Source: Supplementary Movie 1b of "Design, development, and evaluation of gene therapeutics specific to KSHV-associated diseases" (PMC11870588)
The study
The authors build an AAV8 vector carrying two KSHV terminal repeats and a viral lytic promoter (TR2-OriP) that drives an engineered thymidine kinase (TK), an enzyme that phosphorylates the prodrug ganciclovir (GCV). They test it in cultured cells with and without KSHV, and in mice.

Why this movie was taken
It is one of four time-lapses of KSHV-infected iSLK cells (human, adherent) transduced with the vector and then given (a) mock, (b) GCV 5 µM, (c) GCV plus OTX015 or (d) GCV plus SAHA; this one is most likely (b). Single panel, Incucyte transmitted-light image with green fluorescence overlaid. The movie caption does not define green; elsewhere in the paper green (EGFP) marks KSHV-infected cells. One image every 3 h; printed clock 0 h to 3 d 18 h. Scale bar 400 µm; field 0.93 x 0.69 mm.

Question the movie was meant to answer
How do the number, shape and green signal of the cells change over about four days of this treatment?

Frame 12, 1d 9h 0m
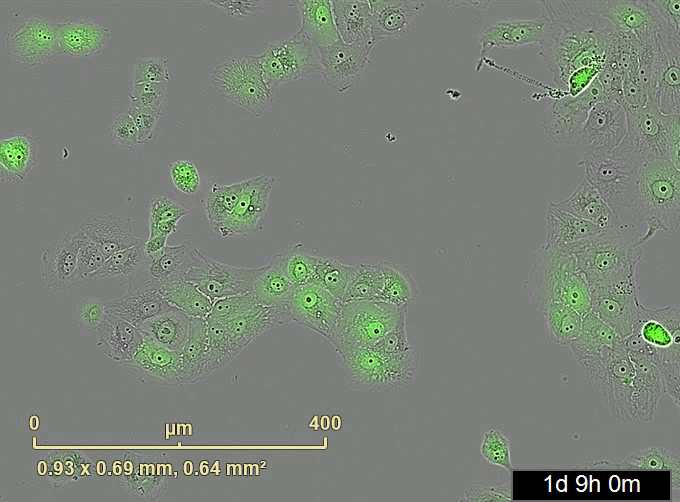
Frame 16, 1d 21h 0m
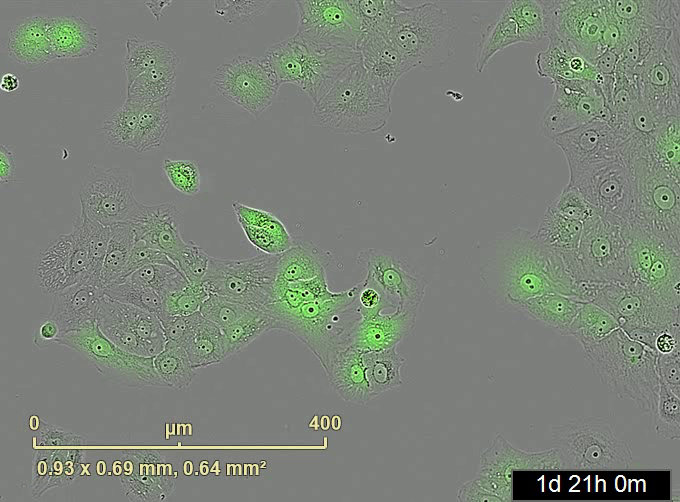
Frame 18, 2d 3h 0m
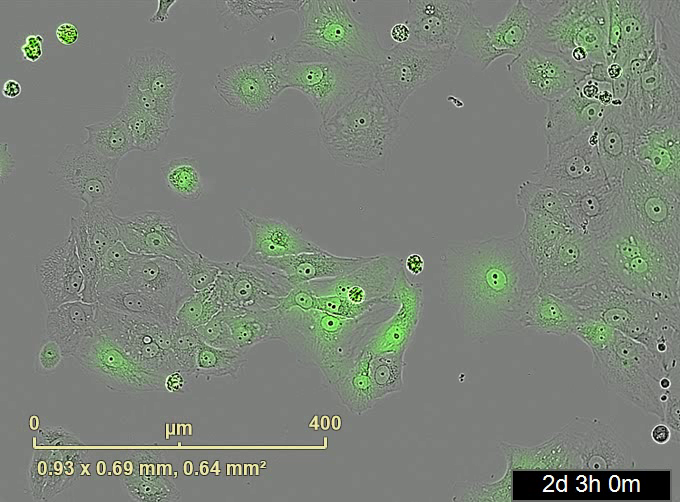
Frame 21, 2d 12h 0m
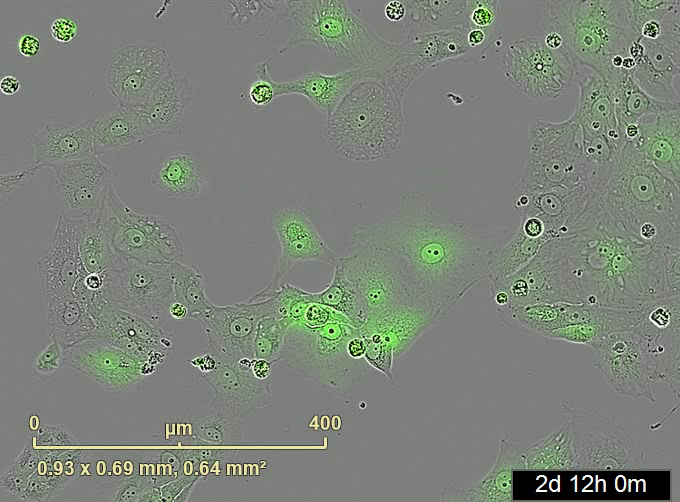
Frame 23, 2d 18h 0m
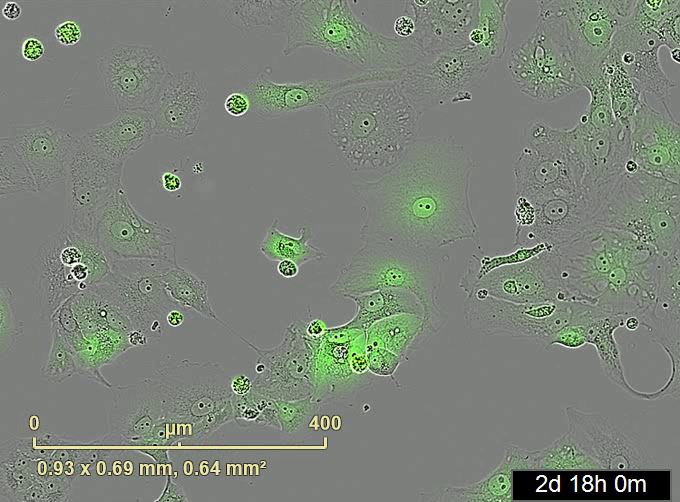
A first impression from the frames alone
Failed cytokinesis followed by nearly two days of binucleate survival, then sudden death. Frames: the cell rounds at 1d 9h and is still compact at 1d 12h. By 1d 18h two abutting nuclei lie in one EGFP-bright body with no visible border. It stays spread through 3d 9h and is replaced by a ball and fragments at 3d 12h. Known: replication damage can cause mitotic failure and delayed death. Inference: TK-ganciclovir may kill some cells through a failed mitosis rather than directly in S phase. The 3 h gaps leave lineage uncertain.

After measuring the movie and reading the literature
Touching-nuclei cell lives 39 hours, then dies
In one culture, probably given a cell-killing gene plus its prodrug, one bright green cell rounded up, flattened again as a body with two touching nuclei, stayed that way for 39 hours and then broke up, but normally divided pairs in the control movies can look the same for up to 18 hours, so a failed division is not proven.

The decisive test went partly against the failed-division reading. In the mock movie an isolated cell divides at 9 h and then shows two close nuclei in what looks like one shared body until 27 h. At 30 h a large round cell and smaller daughters sit in its place, and about four cells follow, so the "binucleate" body was really two cells. Pairs in media-4 and media-5 also briefly look borderless while being separate cells. A shared outline with no visible border is therefore not evidence of one cytoplasm in this imaging.

What is seen is one cell. A bright mononucleate cell rounds between 1d 6h and 1d 9h and is still compact at 1d 12h, having moved about 70 µm with a retraction trail. At 1d 15h, a frame the first reader skipped, there is a spread cell with one visible nucleus and a ball beside it. From 1d 18h two touching nuclei lie in one green body. Green sums before and after agree within about 10%, apart from 62k in the intermediate frame, and no other bright source appears, so the lineage is likely. The nuclei stay 22.8 ± 2.9 µm apart in 14 of 14 frames, 39 h. At 3d 9h the body is intact; at 3d 12h it is fragments. Several bodies remain, which would fit one dying cell or two.

The 39 h coupling is about twice the longest mock look-alike followed, and both nuclei disappear in one interval. That keeps failed or reversed cytokinesis at about even odds, with completed but apposed daughters the main rival.

The long rounding is weak support. Of 22 mock sites with rounded cells, 21 had none by the next frame and one stayed partly compact; but a media-4 cell that took two frames to contract and round still gave two cells. In the main movie three earlier divisions gave two nuclei or cells by the next frame. One further late cell rounded over two frames and respread with several nuclei or lobes, but was not seen to die.

Cause is untested. The drug label comes from file order, there is one field per condition, and many mononucleate cells die over the same days. Nothing here shows that ganciclovir kills through failed mitosis.

The paper reports delayed loss of cells, DNA-damage signatures and caspase 3; the passages and figures examined (3, 5, 6, Supplementary 2) do not address binucleation. The nearest opened paper, on cisplatin, already describes death in the interphase after mitosis. What is left is one candidate cell.

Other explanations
1. Two completed daughters that stayed pressed together and died within the same 3 h (about 35%). For: mock look-alike for 18 h before separate mitoses, media-5 pair at f3-f5 resolving to two cells, main f7-f9 pair that shares one outline then separates; f14 spread cell plus ball; several death bodies at f29-30. Against: 39 h fixed spacing and joint loss.
2. The rounded body died (f14 ball) and an unrelated cell came from the right edge (about 10%). For: the f14 cell reaches towards the edge, large jump. Against: green is conserved; no large remnant at f15.
3. Cell fusion (about 5%). For: abutting nuclei. Against: no bright second cell seen merging.
4. Whatever the anatomy, spontaneous in this cell line rather than drug-caused: cannot be excluded.
5. Death is ordinary TK/GCV apoptosis, with two nuclei incidental: equally good for the death step.

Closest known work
Nearest opened: PMC5029634 (passages), cisplatin live imaging: some cells die in the interphase after a mitosis (13%), more without mitosis (45%). Same: delayed single-cell death after DNA damage. Differs: drug and cells; no two-nucleus TK/GCV cell in passages read.
Also opened in passages: PMC11202008 (TK.007/GCV), killing discussed via S-phase incorporation; PMC4951338 (rAdV-TK/GCV), γH2AX, p53, arrest and apoptosis. Neither passage set mentions binucleation.
Abstract only: PMC8656038, PMC4600505 (mitotic catastrophe reviews); PMC12217976 (DNA bridges, replication stress and abandoned cytokinesis).
Memory only, untested: older reports of ganciclovir late S/G2-M arrest with death in a later cycle.
Left as new: at most one illustrative TK/GCV cell, of unproven anatomy.

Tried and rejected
- My earlier claim that mock cells make the failed-division look distinctive: withdrawn after checks. The earlier mock comparison rested on 5 cells.
- Halo detector: found f12 but missed f13 and early divisions, so it finds sites but gives no rates.
- Binucleation census: dropped, mock is crowded.
- Nuclear volume, mother versus pair: profiles too soft.
- media-4 pair at (145,125): separate cells converging.
- media-5 cell at (64,217): resolves into two cells. media-5 cell at (193,314): outcome ambiguous.
- Main cell at (430,30): one nucleus with several nucleoli.

